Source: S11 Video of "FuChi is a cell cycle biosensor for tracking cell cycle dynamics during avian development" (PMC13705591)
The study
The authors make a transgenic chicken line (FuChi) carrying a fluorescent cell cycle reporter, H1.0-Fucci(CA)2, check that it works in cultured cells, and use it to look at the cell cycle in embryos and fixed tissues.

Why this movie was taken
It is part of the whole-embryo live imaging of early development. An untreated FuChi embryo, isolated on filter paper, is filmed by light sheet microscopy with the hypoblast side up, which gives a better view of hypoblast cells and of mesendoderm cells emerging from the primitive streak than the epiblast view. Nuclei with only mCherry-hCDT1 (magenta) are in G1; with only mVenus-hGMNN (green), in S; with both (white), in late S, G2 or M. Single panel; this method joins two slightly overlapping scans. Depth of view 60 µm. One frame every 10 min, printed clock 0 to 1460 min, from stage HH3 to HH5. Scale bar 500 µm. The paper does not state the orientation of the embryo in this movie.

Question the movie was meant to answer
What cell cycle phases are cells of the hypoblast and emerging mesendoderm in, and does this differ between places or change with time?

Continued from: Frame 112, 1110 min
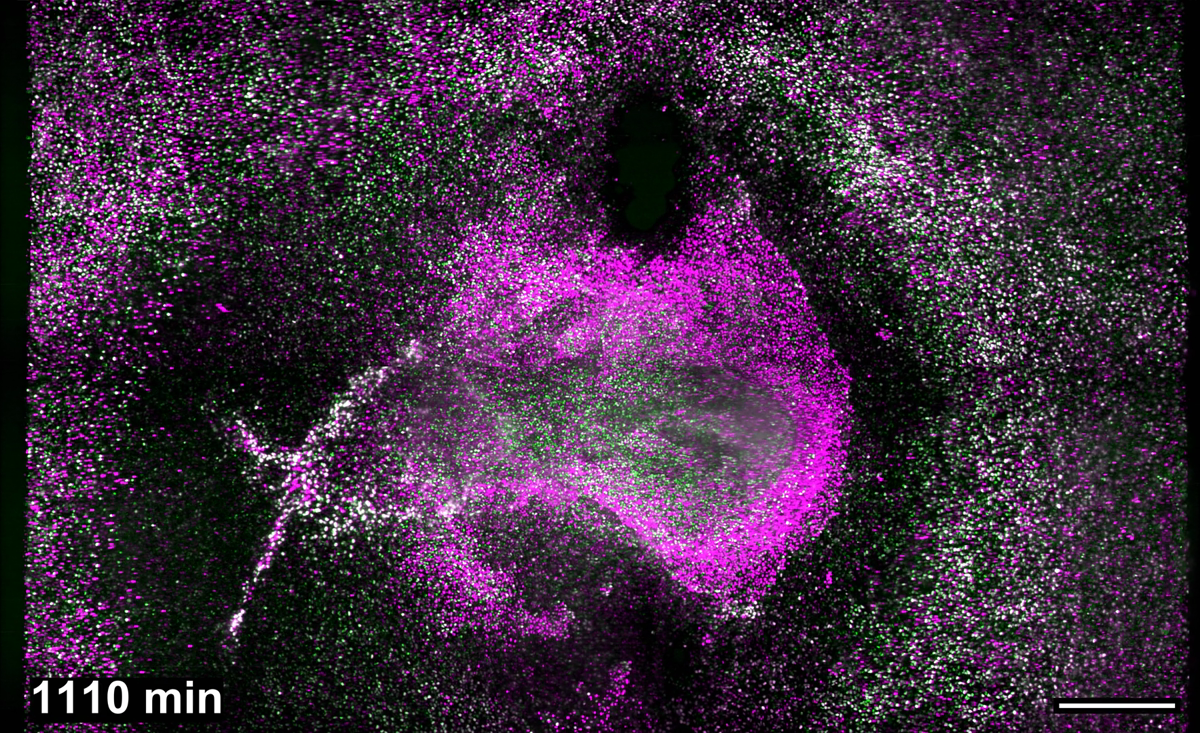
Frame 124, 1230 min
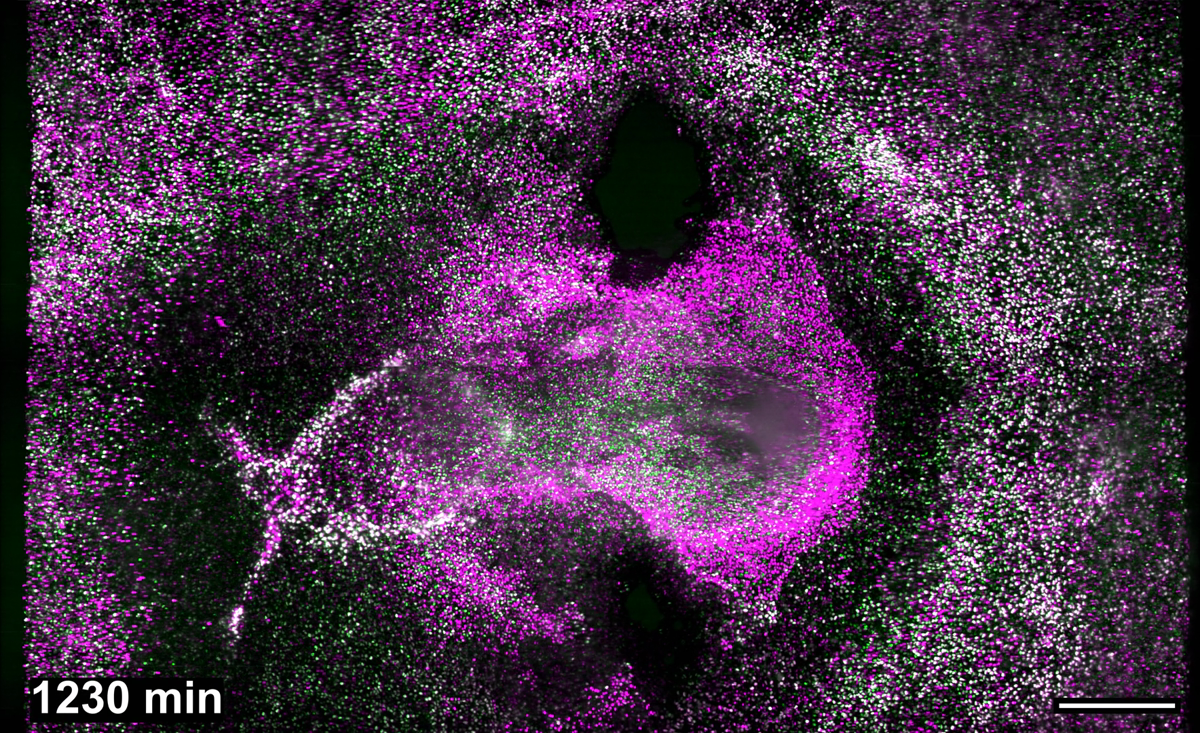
The blastoderm keeps tearing along its weak flanks. The reopened gap grows steadily from about 300 by 650 µm to 500 by 760 µm, and from about 1210 min a smaller nucleus-free hole opens in the thinned tissue of the opposite flank. Two failures on opposite sides point to tension across the whole sheet, probably from outward pull at the blastoderm edge.

The front moves out by about 80–100 µm, fastest early on. Cells just beyond it move about 60–70 µm and the rear junction shifts the opposite way, so stretching still explains most of the advance, with perhaps a little spreading of the sheet itself. Margin cells stay mostly in G1 even where the sheet thins beside the hole, so their state is stable under stretch.

Late S/G2/M cells along the rear arms align into sharper lines, consistent with a tensed sheet edge. Behind the front, a diffuse zone without resolvable nuclei expands; tissue there, perhaps thickening axial mesoderm or neural plate, may be bulging out of focus, so its phases cannot be read.

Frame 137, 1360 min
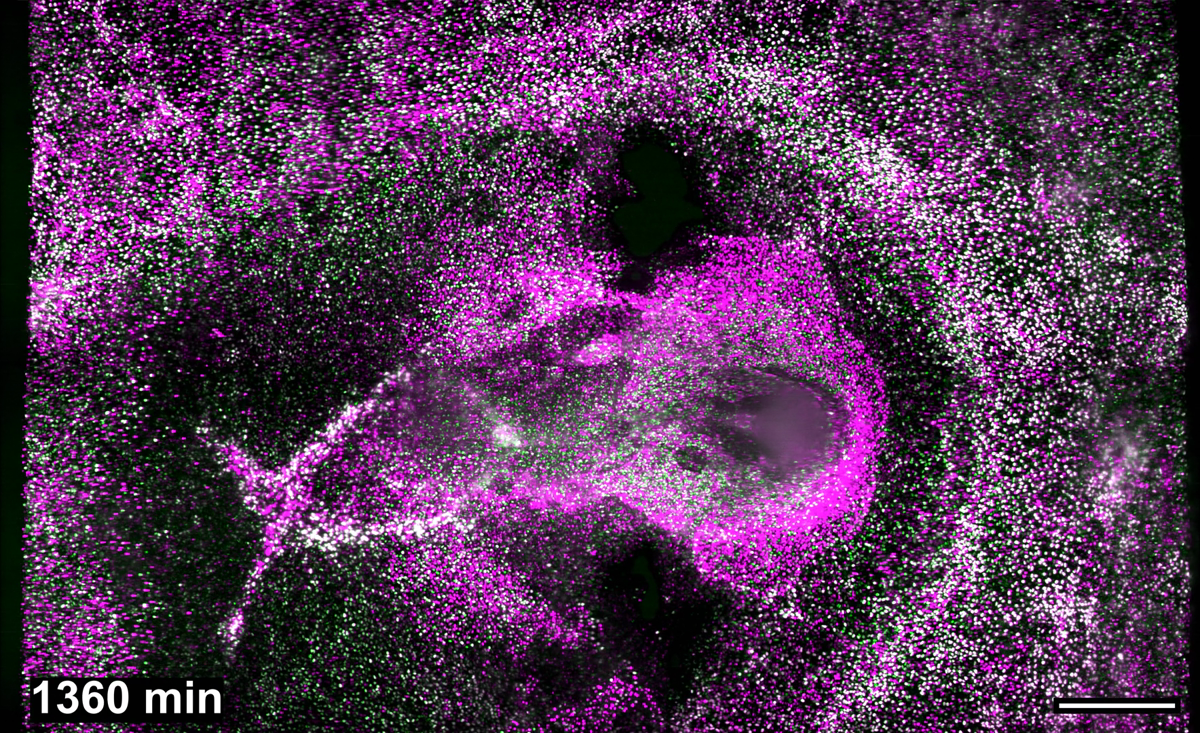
The blastoderm is repairing its flanks again, so the progressive tearing I described has reversed. The larger hole changes little until about 1270 min, then shrinks to roughly 400 by 525 µm. Its peripheral edge moves inward by about 200 µm while the edge beside the domain stays nearly still. By 1360 min the hole is lobed, which suggests uneven closure, with tissue probably advancing locally rather than one smooth contractile ring tightening. The opposite hole enlarges a little until about 1250 min, then narrows toward a slit.

The domain's lateral corners retract, narrowing it by about 150 µm, while its front advances only about 50–65 µm. Release of lateral tension could explain this, as could convergence of the tissue itself. Margin cells stay mostly in G1 through this narrowing, as they did through stretch, so their state does not simply follow crowding.

Behind the front, the zone without resolvable nuclei gains a sharp, arched anterior border. Together with clearer ridges alongside the midline, this suggests buckling or the start of head folding, though depth remains uncertain.

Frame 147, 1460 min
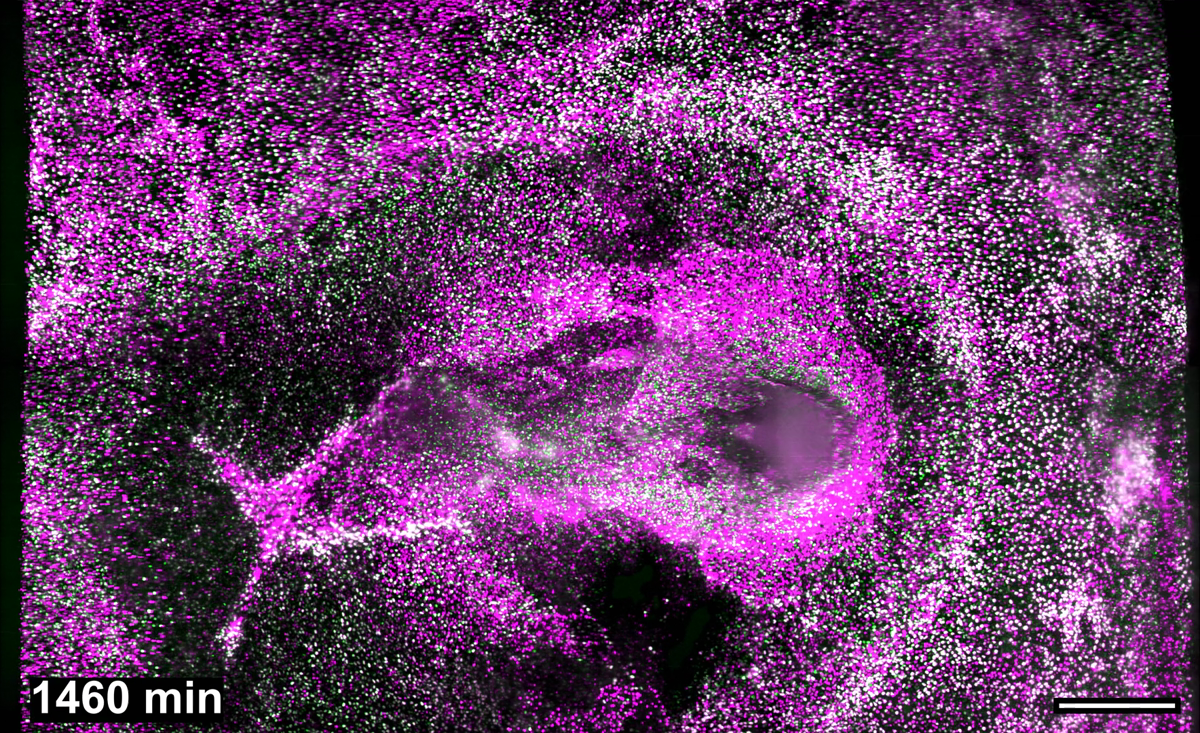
The blastoderm finishes repairing one flank while the opposite flank fails again. The larger hole fills mainly from its peripheral side, whose edge moves about 300 µm toward the domain by 1410 min. A small nucleus-free remnant persists then, and by about 1430 min sparse, dim, mostly mCherry-positive nuclei occupy the space. Their dimness suggests a thin or deeper layer, so I cannot tell whether cells crawled in or the underlying tissue rose into view. The opposite slit widens early, then partly fills by 1460 min, correcting my impression that both flanks were healing. The sheet apparently stays near its mechanical limit, with tension probably shifting between flanks.

The front advances only about 45 µm, and the arched, unresolved zone behind it moves forward by about the same amount, so the ventral belt between them keeps its width. The zone is carried with the sheet rather than pushing through it, which gives no added support to a head fold.

Margin cells remain mostly in G1, but double-positive cells become more frequent among them, near 30% in the frontmost belt; some may be re-entering the cycle, though both reporters now brighten across the field. Double-positive nuclei dominate the area opaca beyond. Across the movie, phase therefore differs by region, and the ventral sheet's G1 bias arises with time.

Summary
During gastrulation, epiblast cells ingress through the streak, and emerging endoderm displaces the hypoblast. At 0 min most area pellucida cells are in S, area opaca cells are more often double-positive, and mCherry-positive cells cluster at one end of the streak and along parts of the area opaca border. By 220 min a sharply bounded, rounded domain, probably mesendoderm, has formed; it is S-rich, with double-positive late S/G2/M cells at its margin. These crowd into a rim by 410 min as gaps open on both flanks and the domain's flared rear thins and flows away from the front. From about 470 min G1 cells accumulate in the rim and then inward, and the gaps, largest near 480–570 min, begin to close. By 790 min a G1-rich belt surrounds a more S-rich interior, and the sheet has widened. After 1060 min the flanks reopen and heal unevenly while the domain lengthens and then narrows. Double-positive cells line arms at its rear and a crescent beyond its front. By 1460 min an arched, unresolved zone lies behind the front. I suggested head folding, but the stated end stage, HH5, precedes the usual head fold, and the zone only moves with the sheet, so buckling is at least as likely.

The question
The movie answers partly. Phase clearly differs by place and time: S dominates the area pellucida at 0 min, late S/G2/M marks the domain's margin at 220 min, and G1 predominates in that margin from 790 min, peaking near 90% of the frontmost cells at 1110 min and still about 70% at 1460 min. The interior keeps more S cells, while the rear arms and the area opaca beyond the front are mostly double-positive. It does not securely assign these phases to hypoblast or mesendoderm, because no lineage marker is present and epiblast may enter the imaged depth. It also cannot separate long G1 from cell replacement, since single cells are not followed. Field-wide brightness changes too: mVenus falls until about 540 min, then roughly doubles, while mCherry rises about fourfold and saturates in places by the end. Early bleaching, reporter build-up, depth or display could contribute, so local contrasts are safer than absolute proportions.

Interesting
1. Margin cells remain mostly in G1 while their sheet widens, stretches and narrows (790–1460 min). G1 may follow endoderm fate rather than crowding or tension. I am moderately confident of the persistence, less so of the cause. Single-cell tracking with EdU pulses and SOX17 staining, plus controlled stretch, would test this.

2. A faint branching ridge at the domain's rear, visible by about 330 min, becomes a three-armed line by 600 min, and double-positive cells thicken and branch it by 1110 min. It could be a tissue boundary holding cells in G2, or a fold stacking nuclei. The pattern is clear; its identity is uncertain. Optical sections, phospho-histone H3 and hypoblast or endoblast markers would help.

3. The flanks open, close and reopen, with a nucleus-free hole at 1110 min that is filled by 1460 min, as the opposite flank fails again. This suggests tension near the sheet's mechanical limit, perhaps from mounting or from edge cells, which are known to hold the blastoderm under tension as they crawl (PMC9490332). I am fairly sure of the gaps, unsure of the cause. Membrane imaging, laser cuts, edge detachment and myosin inhibition could separate tearing, lifting and repair.

